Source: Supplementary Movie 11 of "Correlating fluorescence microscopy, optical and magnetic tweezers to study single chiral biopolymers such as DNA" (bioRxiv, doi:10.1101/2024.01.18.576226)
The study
The authors combine optical tweezers, magnetic tweezers and fluorescence microscopy in one instrument (COMBI-Tweez), so that a single DNA molecule lying parallel to the focal plane can be stretched, twisted and imaged at the same time. There are no cells; everything is in vitro in a flow cell.

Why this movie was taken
It is part of the fluorescence work on positively supercoiled (overtwisted) DNA. A DNA molecule, probably the paper's ~15 kbp lambda-derived construct, links an anchor bead (nominally 5 µm, stuck to the glass) to a magnetic bead (nominally 3 µm) held by the optical trap and rotated by a magnetic field. SYBR Gold, excited at 488 nm, labels the DNA. Single greyscale panel; first-frame labels mark the trapped rotating bead (top), the DNA tether (middle) and the anchor bead (bottom). A clock is printed at top left, starting at 0.00 s. Scale bar 1 µm. The applied force, rotation rate and whether a force clamp was on are not stated for this movie.

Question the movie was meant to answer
How do the DNA tether and the two beads behave while the DNA is under positive supercoiling?

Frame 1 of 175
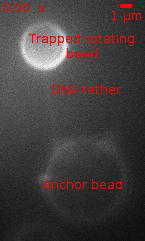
A single DNA molecule is being used here as a torsional spring, linking an anchor bead fixed to the glass to a magnetic bead held in the optical trap. If both strands are attached at each end and the backbone is unbroken, the ends cannot swivel, so each turn of the magnetic bead changes the DNA's linking number. Overwinding first tightens the helix. Past a critical torque that rises with tension, DNA is known to buckle into plectonemes, which shorten it and can pull the trapped bead toward the anchor. SYBR Gold brightens on binding and intercalates, unwinding the helix by about 19° per dye and lengthening it (PMC8136779). Intercalation into DNA whose ends are already fixed adds positive supercoiling (PMC6301789, with a different dye), so it pushes the same way as the imposed turns.

At 0.00 s the bead surfaces are about 6.5 µm apart by the printed scale bar, or 5–6 µm if the nominal bead sizes are right. Bare 15 kbp DNA is about 5 µm long, and the authors report that the dye lengthens it by over 30%, to roughly 6.6 µm. The tether is therefore probably close to fully extended, with no plectoneme evident. The DNA itself cannot be made out beneath the label. The trapped bead has a bright rim, probably surface-bound DNA and dye, while the anchor is dim with a few brighter patches. One frame cannot show rotation or how many turns are already stored.

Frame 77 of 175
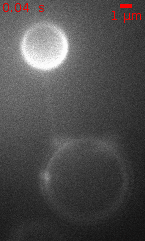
The tether and both beads hold essentially the same geometry over this interval, which the clock shows is only 0.04 s. The trapped bead stays centred and the gap to the anchor is unchanged, so the DNA has not measurably shortened and nothing indicates plectoneme growth pulling on the trap. If the bead turns at around 1 Hz, a plausible rate for magnetic rotation, it would add only about 0.04 of a turn in this time, far too little to buckle 15 kbp of DNA. The bead's nearly uniform rim still gives no landmark for confirming rotation.

With the label gone, a very faint streak may run from below the trapped bead toward the near-left side of the anchor, possibly the stained tether, but it barely exceeds the background. Both beads and the background brighten together, which fits a change in excitation or exposure better than extra SYBR Gold binding within 40 ms.

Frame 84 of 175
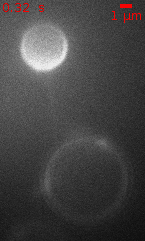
The tether stays extended over this 0.28 s and becomes traceable as a thin, straight strand from the underside of the trapped bead to the anchor's upper-left shoulder, clearest at 0.16–0.24 s. Its brightness is even along its length. In a companion movie of a longer twisted molecule, plectonemes appear as discrete bright spots on the tether; no such spot is seen here, although this faint strand could hide a small one. The bead gap changes by no more than about 0.1 µm, so plectonemes are not measurably reeling in the trapped bead.

Loose DNA on the anchor accounts for most of the motion. Patches on its upper-left and left sides sharpen by 0.12 s. The upper-left one then blurs out along the rim and the left one fades, while an upper-right patch present from the start sharpens by 0.32 s. The study's own images show single DNA molecules bound around an anchor bead in this way, so these are probably surface-bound, untensioned coils fluctuating in and out of focus.

The trapped bead dims, most visibly on the side away from the anchor; the near side is close to display saturation early on, which exaggerates the difference. SYBR Gold bleaching could explain the overall loss, and tilt or defocus the rest. In other work, illuminated dye also nicks DNA (PMC6301789), which would release stored twist, but nothing here tests that.

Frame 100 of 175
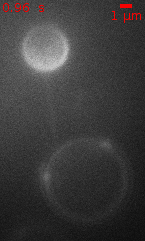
The tether stays straight and nearly fully extended through 0.96 s while the trapped bead is probably being turned. The bead rocks sideways by about 0.1 µm, with extremes near 0.56 and 0.96 s, so about twice per second over the movie so far. A labelled rotating bead in the study's brightfield movie rocks at the same rate, whereas a trapped bead after tether breakage does not, so driven rotation explains this better than thermal motion. Two cycles mean at most a couple of turns, tiny beside the roughly 1,400 helical turns in 15 kbp, so most of the stored twist must have been added earlier.

The bead also creeps toward the anchor by roughly 0.1 µm, mostly between 0.5 and 0.65 s as it briefly blurs. This shortening of about 2% could reflect growing DNA tension, but trap drift or defocus could mimic it. No bright spot forms on the strand, so no plectoneme is resolved.

A loose coil gathers on the anchor's top edge at 0.36–0.40 s, lifts off by about 1 µm by 0.56–0.60 s and blurs almost to background by 0.68 s. It lies about 2 µm from the tether line, so it is probably DNA leaving the anchor surface rather than a plectoneme. The other two patches flicker but stay put.

The trapped bead keeps dimming, consistent with SYBR Gold bleaching, and stays brightest facing the anchor. Turning about the tether axis would not create that asymmetry.

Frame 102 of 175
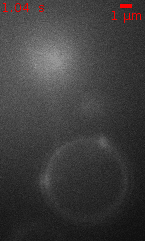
The trapped bead abruptly leaves the optical trap, most likely pulled out by its DNA tether. At 1.00 s the strand is still present while the bead's rim softens and shifts about 0.1 µm sideways. By 1.04 s the bead is only a diffuse glow, displaced about 1.2 µm, mainly toward the anchor. The anchor's rim stays sharp, so the bead itself has moved out of the focal plane.

A free bead this size should diffuse only about 0.1 µm in 40 ms, so a directed force, at least about 0.5–1 pN against water drag, is likely. The authors describe this movie as DNA buckling under positive supercoiling and pulling the bead from the trap. Their brightfield buckling movie shows the same behaviour: the bead blurs and runs toward the anchor at up to about 25 µm/s. When a tether breaks in another of their movies, the bead stays in the trap and the DNA retracts, so breakage alone fits poorly. A magnetic pull is also unlikely, because this instrument uses a nearly uniform field that twists the bead but should exert little net force.

The tether can no longer be followed, so its survival is inferred from the bead's motion. A diffuse patch between the beads lies well off the former tether line and is probably a drifting loose coil. No plectoneme was resolved beforehand, so the buckling itself is not seen directly.

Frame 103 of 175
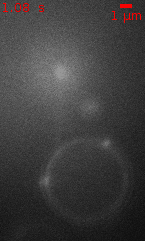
The freed magnetic bead continues away from the trap, so its release at about 1.0 s was the start of sustained travel, with no sign of recapture. Its glow is broader and more diffuse, so it is probably further from the focal plane. Its brightest point lies about 1.2 µm further along, mainly toward the anchor. The compact core may be the defocused bead lensing its own SYBR Gold light, so it may not mark the bead's exact centre.

A second step of this size and direction in 40 ms (25–30 µm/s) again needs roughly 0.7 pN against water drag. A tether shortening by buckling or recoil could supply this. Bulk flow fits poorly, because the diffuse patch between the beads barely moves while it sharpens.

That patch is probably still a loose coil. It lies more than 2 µm to the side of the line from the bead to the tether's former attachment on the anchor, and no strand joins it to either bead, so it cannot be called a plectoneme. The anchor's two patches only fluctuate, consistent with surface-bound DNA.

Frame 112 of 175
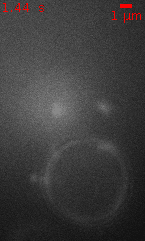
The freed magnetic bead keeps moving toward the anchor but slows several-fold, which is how a recoiling DNA spring would behave. It travels roughly 3 µm in 0.36 s. Its speed falls from 25–30 µm/s to about 10 µm/s by 1.2 s and about 5 µm/s by 1.44 s. The matching drag force drops from about 0.7 to 0.1–0.2 pN, the range in which DNA is known to lose extension entropically. The bead also heads for the anchor's upper-left edge, where the tether had ended, so an intact tether is more likely. A magnetic pull would need a field gradient that this uniform-field instrument is not designed to make. No strand is visible, so recoil cannot be separated from supercoil shortening.

The loose patch first moves toward the anchor, then back and outward past the bead. It is therefore probably free DNA, perhaps stirred by the bead's wake, and argues against uniform flow. On the anchor's left side, DNA extends outward as a separate spot at 1.44 s, probably still surface-attached.

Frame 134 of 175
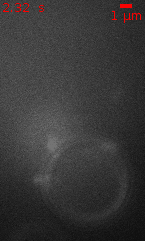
The freed magnetic bead reaches the anchor and nearly stops, so any tether between them must now be slack or collapsed. Its bright core advances at roughly 4 µm/s until about 2.04 s, then slows to about 1 µm/s at the anchor's upper-left edge. That arrest comes as the centre separation falls to about the sum of the two radii, so contact explains it better than gradual loss of tension. The fairly steady approach, needing only about 0.1 pN, weakens the earlier case for simple entropic recoil; plectonemes forming in still-twisted DNA as tension falls would also fit, but none is visible.

The core overlaps the anchor's rim without displacing it, so the bead is probably riding higher, since the glass leaves little room below.

A bright band joins the core to the left DNA patch from about 1.88 s, but it follows the anchor's rim, which brightens steadily as the bead nears, so it cannot be identified as tether. The left patch draws in, then spreads outward again by 2.32 s, and DNA at the upper right reaches outward briefly around 1.96–2.00 s; both fit surface-attached coils. The loose coil fades by about 1.7 s to a smudge barely above background, probably drifting out of focus.

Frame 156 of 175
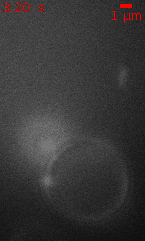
The magnetic bead now rests against the anchor, with its core shifting only about 0.4 µm in 0.88 s, so contact still explains the arrest best. Its glow brightens and gathers into a rounder disc while the core softens, although it stays broader than the sharp outline it had in the trap. The bead is therefore probably returning toward focus, perhaps settling under its own weight if it arrived from above. Any surviving tether must be mostly slack. The band toward the left DNA patch still hugs the rim, where the anchor may be refracting the bead's light.

A SYBR Gold-labelled coil brightens in open fluid from 2.48 s, close to where the faded loose coil was last faintly seen, so it is probably the same molecule coming back into focus. It drifts nearly 2 µm away from the anchor by 3.20 s and switches repeatedly between a compact spot and a short streak. It joins neither bead, so it is probably free DNA changing shape thermally, possibly a tether fragment, but not evidence of a plectoneme. The anchor's left patch compacts, while the upper-right one flares at 2.76 s and fades, as expected for loosely attached DNA.

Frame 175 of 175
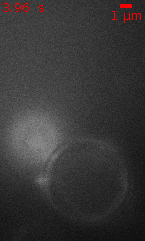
The magnetic bead stays put until about 3.5 s, then slides outward from the anchor by roughly 0.9 µm by 3.96 s, showing that it is not firmly stuck. Its glow also becomes brighter and better defined, so it is probably still returning toward focus. The centre separation grows from about 0.9 of the sum of the two radii to just above it, which is what a bead rolling down the anchor's curved side to its own level would show. It therefore need not have lost contact by much. The speed, about 2 µm/s, is similar to that expected for a 3 µm magnetic bead sinking; thermal motion could contribute. Any surviving tether must be slack enough to allow the movement.

As the bead moves out, the bright band stays with the anchor's rim, so it is unlikely to be tether. The left DNA patch spreads along the rim at 3.56 s, then gathers and extends outward, as a loosely attached coil would. The free coil in open fluid contracts from a streak to a spot by 3.44 s, dims at 3.56–3.68 s, brightens again and vanishes by 3.96 s, consistent with thermal relaxation and movement through the focal plane.

The movie ends with no resolved plectoneme and the tether's fate unknown.

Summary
In this assay one DNA molecule acts as a torsional spring between a fixed anchor bead and a rotated, trapped magnetic bead. If torsionally constrained, overwound DNA is known to store twist until it buckles into plectonemes, which shorten it. From 0.00 to 0.96 s a faint, straight tether ran from the trapped bead to the anchor's upper-left shoulder, spanning about 6.5 µm by the printed scale bar, near the full length expected for dye-lengthened 15 kbp DNA. The bead rocked sideways by about 0.1 µm twice per second, probably from its rotation, and crept roughly 0.1 µm toward the anchor. Its SYBR Gold signal fell, probably through bleaching, while loose DNA fluctuated on the anchor and one coil lifted off.

At 1.00–1.04 s the magnetic bead left the trap and the focal plane. It moved toward the anchor at 25–30 µm/s, then about 4 µm/s, nearly stopping at the anchor's upper-left edge by 2.32 s. It stayed there until about 3.5 s, then slid outward about 0.9 µm by 3.96 s while returning toward focus. Most distances use the printed scale bar; the nominal bead sizes would make them 10–25% smaller.

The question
The movie shows the beads' behaviour clearly: near-constant separation (frames 1–100), sudden departure of the trapped bead (frames 102–103), travel to the anchor (frames 112–134) and a late outward slide (frame 175). The anchor stays fixed throughout. The authors describe the event as DNA buckling under positive supercoiling and pulling the bead from the trap, and the motion fits. Their brightfield buckling movie shows a similar escape at up to about 25 µm/s, while in their broken-tether movie the bead stays trapped. The buckling itself is not resolved: the tether is visible only until 1.00 s, and no plectoneme or break is identifiable. The number of turns, the force and the sign of the supercoiling cannot be read from the frames.

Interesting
First, the trapped bead escapes abruptly after at most about 2% shortening and with no visible plectoneme. Sudden buckling is the best explanation, with moderate confidence. Trap failure remains possible, but a magnetic pull is unlikely in a nearly uniform field. Synchronised trap power, force and turn records, with nicked and untwisted controls, would test this.

Second, the bead approaches fast, then slowly and fairly steadily, ending near where the tether was attached. This could be DNA recoil followed by plectoneme growth at low tension; confidence that the tether survived the escape is moderate. The brightfield bead covered a shorter gap in about 0.2 s, so why this one took a second is open. Three-dimensional tracking, or cutting the DNA with nuclease, would help.

Third, SYBR Gold-labelled patches flicker on the anchor while at least one coil drifts freely. They resemble the single DNA molecules the authors image on anchor beads, so they are probably extra DNA, with moderate to high confidence, and could be mistaken for plectonemes or form additional tethers. In the authors' plectoneme movies the bright spots lie on the tether line; these do not. DNase, DNA-free beads and washing would test their identity.

